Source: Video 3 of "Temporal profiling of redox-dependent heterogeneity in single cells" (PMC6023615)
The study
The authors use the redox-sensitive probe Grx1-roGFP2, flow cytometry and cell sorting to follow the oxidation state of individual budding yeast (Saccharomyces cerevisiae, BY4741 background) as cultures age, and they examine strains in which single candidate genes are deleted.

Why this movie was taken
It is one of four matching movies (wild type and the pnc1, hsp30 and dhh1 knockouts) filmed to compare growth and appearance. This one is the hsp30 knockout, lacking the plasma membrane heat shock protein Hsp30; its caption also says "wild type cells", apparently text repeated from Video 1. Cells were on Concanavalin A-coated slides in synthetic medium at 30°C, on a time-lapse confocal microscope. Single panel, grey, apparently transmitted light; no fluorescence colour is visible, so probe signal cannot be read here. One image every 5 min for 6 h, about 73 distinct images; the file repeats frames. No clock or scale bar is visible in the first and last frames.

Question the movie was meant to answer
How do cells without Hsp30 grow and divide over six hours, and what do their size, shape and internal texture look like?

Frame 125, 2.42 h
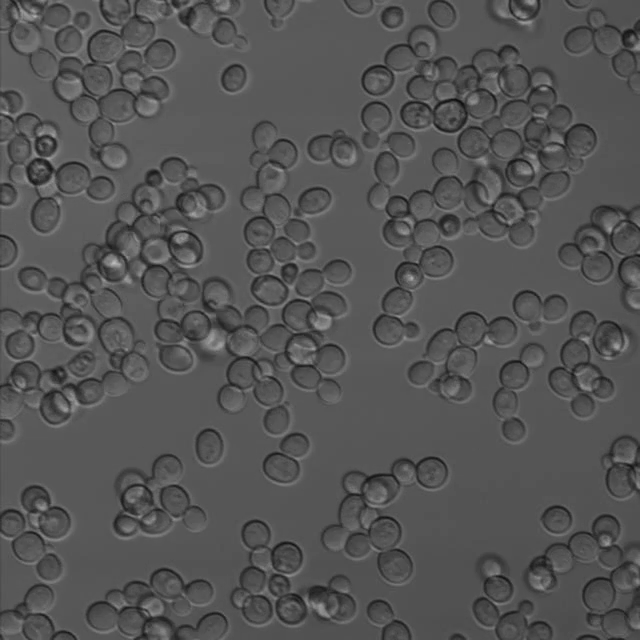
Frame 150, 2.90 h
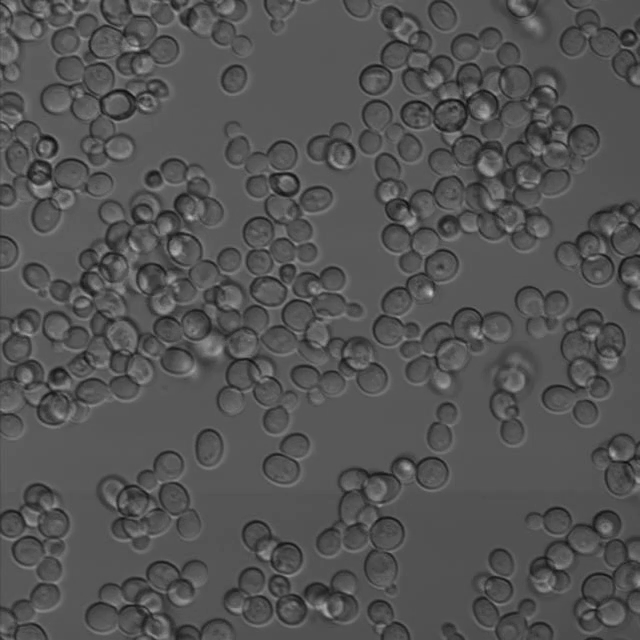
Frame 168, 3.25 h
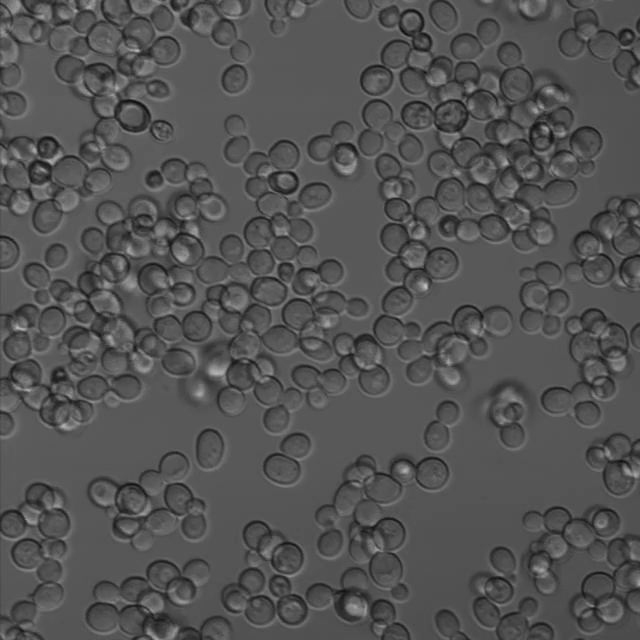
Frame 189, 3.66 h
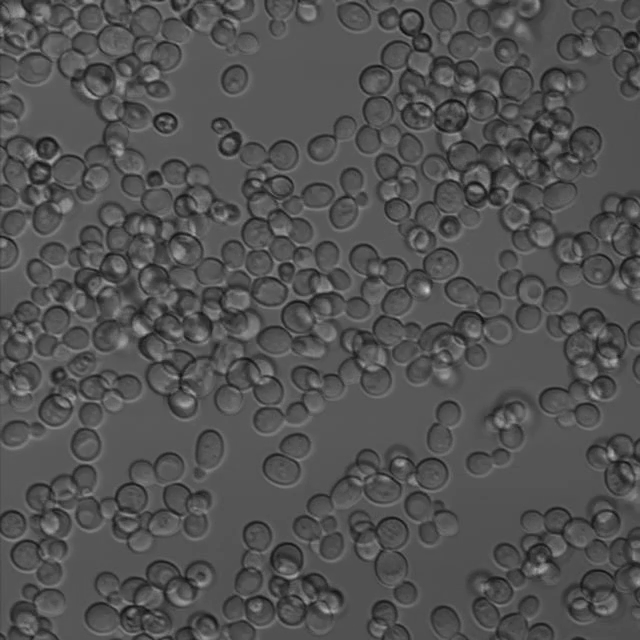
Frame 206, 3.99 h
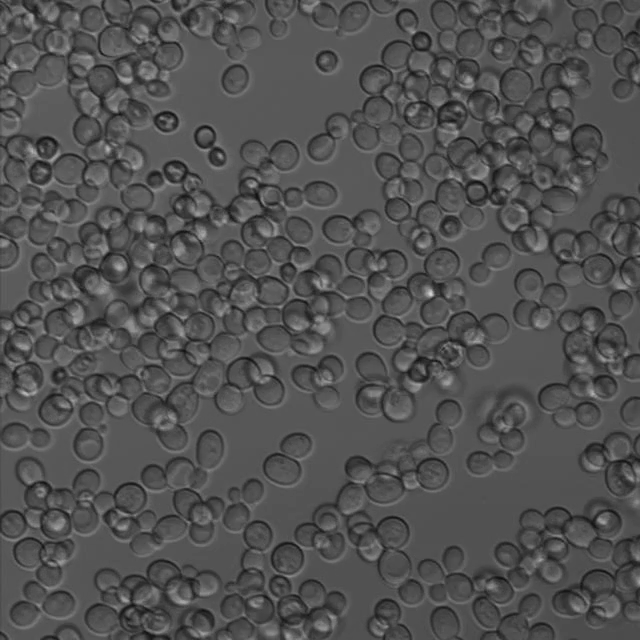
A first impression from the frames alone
One collapsing pair can be traced back to bud emergence about 1.6 h earlier. Frames: this initially small cell shows a small bright body on its far side near 2.4 h. The body enlarges to near the size of the parent by about 3.4 h, and at 3.99 h two dark bodies, one crinkled, lie where the smooth pair lay at 3.94 h. Inference: this is a mother and her own bud failing at about the time a normal bud would complete cytokinesis or separate, which favours failure linked to cell-cycle stage over random damage. It is a single lineage and nearby cells overlap it, so identity is probable rather than certain.

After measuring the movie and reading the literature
Yeast mother and bud collapse together
In a film of yeast lacking Hsp30, a cell and its own bud both shrank within the same five minutes, and at least 6 of 12 collapse sites examined were joined pairs failing together, but at very different bud ages, so a fixed point in the division cycle is not shown to be the cause.

What could not be tested comes first: transmitted light shows neither death, membrane leakage, an open neck nor light dose, and there is one movie per strain.

The observation itself holds. A small cell beside an already dark body stays smooth for two hours, buds at 125-130 min, and between 235 and 240 min mother and bud change together, the mother shrinking and darkening, the bud crinkling. The lineage is secure in every distinct image. The interval is 110-115 min, longer than the 1.6 h first stated.

Of 12 collapse sites examined in this movie, 6 are clear joined pairs in which both partners change within one 5-min interval, and 2 more are probable. Three are unresolved. One, c, may go the other way: the mother collapses while a smooth cell that could be its bud still touches it. Sites were picked by eye and joined pairs are conspicuous, so this is not a rate.

Bud emergence was seen for five of the 12. Ages at collapse are 55-60, 60-65, 85-90, 110-115 and 120-125 min. Four surviving mothers went from one bud to the next in about 80 to 115 min. So two pairs failed with small buds and two at or beyond the time when a new bud is due. This speaks against failure at a fixed cytokinesis stage, but five timings cannot exclude a weaker bias: none fell below 50 min, and failures of tiny buds are easily missed.

Shared fate is the better reading. In five of five clear cases checked, a touching cell outside the pair stays smooth, and independent failure would rarely coincide (0.01-0.05 expected, a rough figure). Why partners share it is inference: open cytoplasm would serve for young pairs, while the oldest need late neck closure or a common inherited state. Abrupt shrinkage resembles turgor loss after photo-oxidation, and the Methods list 405 and 488 nm lasers, so light damage remains a serious upstream cause.

Pairing is neither strain-specific nor universal. One pair collapses in pnc1 and probably one in dhh1, but dhh1 has two changes and pnc1 one without a visible collapsing partner. Wild type gave no clear paired case among 7 dark bodies followed, with one edge cell darkening.

The source paper does not report collapse in hsp30; Figure 10 shows mother and daughter sharing redox state until separation, and the opened supplements hold only OxD p-values. Nearest is PMC6230929; what remains new is the paired unit. Next: a membrane-exclusion dye and a neck marker, with and without laser exposure.

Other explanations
1) Failure at cytokinesis or separation (the reader's view), about 20%. For: g and i1 had large buds; none of the 5 timed cases was under 50 min (0.6^5 = 0.08 under a uniform 0-125 min spread, and small buds are easily missed). Against: d and f fail at 55-65 min with small buds, while g and i1 fail at 110-125 min; four surviving mothers rebudded after about 80-85, 90-95, 105 and 110-115 min, so these two are at or past the top of that range. An earlier KS test (p=0.18) included s77, now dropped because its parentage and its end state are ambiguous; n is too small either way.
2) Light damage from 405/488 nm scanning as upstream cause (compatible with the best explanation), about 45%. For: Methods name these lasers for this time-lapse; photo-oxidation causes sudden volume loss. Against: no clear paired case in wild type; use and dose in this film are not stated.
3) Hsp30-specific defect, about 15%. Most cases are here, but pairs occur in pnc1 and probably dhh1; one movie per strain, different densities.
4) Focus, drift or an unrelated arrival, under 3% for the target: in place, neighbours in focus, change lasts at least 45 min.

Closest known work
PMC6230929 (opened) is nearest: photo-oxidation of S. cerevisiae gives sudden volume loss, permeabilisation and expulsion of content. Same: abrupt shrinkage. Differs: two-photon targeting of chosen cells, no mother-bud pairs in passages read. Left as new: same-interval collapse of joined pairs without targeting, over a wide range of bud ages. PMC6023615 (source, opened): shared redox state until separation, no paired death. PMC10950784 (opened): membrane damage and exposed membrane at bud scars, no paired collapse in passages read. PMC8874555 (abstract only): Pma1 asymmetry, a loose link. Searches match titles and abstracts only, so absence is weak evidence.

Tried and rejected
Automatic dark-blob detection gave 302 candidates here, mostly overlaps, so events were chosen by eye and strain rates not compared. Bud arc fits failed. Case s77, earlier used as a timed pair and as proof that a neighbour is spared, is withdrawn: its bud emerges at a junction of two cells and only crinkled debris is seen at k53. My earlier count of about ten pairs is cut to 6 clear plus 2 probable, and d's age corrected from 50-55 to 55-60 min. Case e is the crinkled bud of b. Focus and drift candidates in wild type and pnc1 rejected.

